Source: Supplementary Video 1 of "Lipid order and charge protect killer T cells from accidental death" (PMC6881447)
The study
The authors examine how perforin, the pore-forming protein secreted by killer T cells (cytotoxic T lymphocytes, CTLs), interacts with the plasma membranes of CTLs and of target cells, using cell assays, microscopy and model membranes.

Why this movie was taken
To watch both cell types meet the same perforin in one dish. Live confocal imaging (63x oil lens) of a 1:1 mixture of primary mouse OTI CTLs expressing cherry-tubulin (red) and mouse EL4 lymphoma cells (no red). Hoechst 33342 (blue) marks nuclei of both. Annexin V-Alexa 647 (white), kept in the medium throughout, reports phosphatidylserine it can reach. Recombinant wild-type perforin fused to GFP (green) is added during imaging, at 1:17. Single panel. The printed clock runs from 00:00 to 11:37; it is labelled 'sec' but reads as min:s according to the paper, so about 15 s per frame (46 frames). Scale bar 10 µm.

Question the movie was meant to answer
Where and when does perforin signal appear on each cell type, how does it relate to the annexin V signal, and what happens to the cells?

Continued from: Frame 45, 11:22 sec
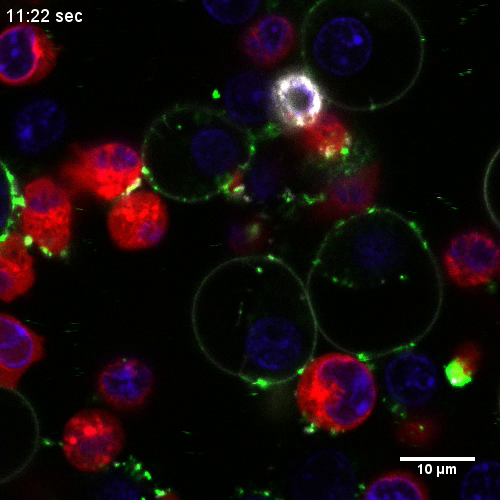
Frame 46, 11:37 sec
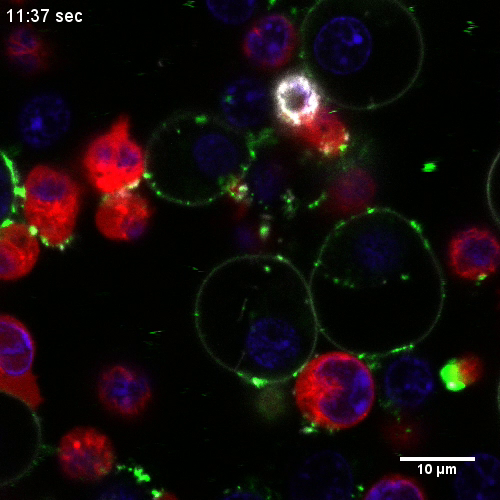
The CTL beside the fourth swollen EL4 is still redirecting its front ten minutes into perforin exposure, so its motility machinery works. Within 15 s it withdraws the broad leading process and sends out a narrow one at roughly a right angle, where it also had a short process at 11:06. The CTL below slides about 2 µm, yet the perforin- and annexin V-positive line stays largely with the upper cell's rear, tilting ownership toward that cell. A fainter annexin V-rich band now spans their contact, so shared or bridging membrane remains possible.

The swollen EL4 cells show no clear further enlargement. They keep their nuclei, and their thin perforin rims carry weak annexin V, which fills only the breached cell. Several other Hoechst-only cells show no ballooned outline, so the EL4 response is uneven.

By the end, perforin surrounds swollen EL4 cells but sits on most CTLs only at poles or contacts. This suggests that CTL membranes resist perforin binding, though the movie does not reveal how, or whether the swollen cells will rupture.

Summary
Perforin normally binds calcium-dependently to membranes facing the killing synapse and forms pores; here CTLs and EL4 cells meet it in the medium. Before addition at 01:17, CTLs crawl, some with annexin V at one pole, while EL4 cells are largely unlabelled. By 01:33 faint perforin rims appear on EL4 cells, becoming punctate and nearly continuous by 02:50-04:08. From about 05:25 two EL4 cells round and show inward membrane strands; they and others balloon by 06:27-07:45, enlarging from roughly 11-15 to 16-18 µm across, and a fourth rounds at 09:02-10:04. The balloons are lopsided, with nucleus and granular cytoplasm on one side and a clear space on the other. Pores letting in ions and water are the probable cause; focus adds to the apparent growth. Growth nearly stops by 11:22; nuclei persist and no rupture is seen. Most CTLs keep tubulin and crawl without swelling. One body is filled with annexin V from 08:16, of unknown history; a shrunken, coated CTL was already dying at 00:00 and later collected perforin.

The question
Perforin marks EL4 membranes from 01:33, before clear annexin V. Annexin V then rises weakly on ballooned rims, about doubling, without filling any EL4 followed from binding. In other work perforin likewise exposed phosphatidylserine, with annexin V dimmer than on necrotic cells (PMC3171411). At CTL edges, typical perforin signal stays at its pre-addition level to 05:41, when EL4 rims are several-fold brighter; it is mostly confined to annexin V-positive poles or contacts. This supports lower binding by CTLs but gives no mechanism. In the companion movie, one hour after addition, CTLs still crawl with perforin at such poles among dead cells heavily labelled by both. Limits are the single shifting plane, tubulin hiding weak rims, annexin V's ambiguity, and no leakage dye.

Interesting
CTL poles carry annexin V before treatment and perforin afterwards. In model membranes, phosphatidylserine traps perforin in dysfunctional aggregates, and ordered lipids reduce binding (PMC8704153), so exposed phosphatidylserine could hold perforin harmlessly here. Colocalisation is fairly sure; protection is not shown. Mask phosphatidylserine with lactadherin or delete scramblases, then measure perforin binding and propidium iodide entry.

The upper right EL4 nucleus stays near 8 µm and ends about 2 µm off-centre as the cell balloons, so membrane seems to lift from the cytoplasm on one side. Moderately sure, given one plane. Use z-stacks with cytosolic, cortical actin and nuclear-envelope markers.

Swelling lags binding by about four minutes, and some Hoechst-only cells show no ballooning. Pore number, repair or volume regulation may set the threshold. The lag is fairly sure; its cause is unknown. Track calcium, dye entry and perforin dose per cell, with pore-dead perforin and osmotic protectants.

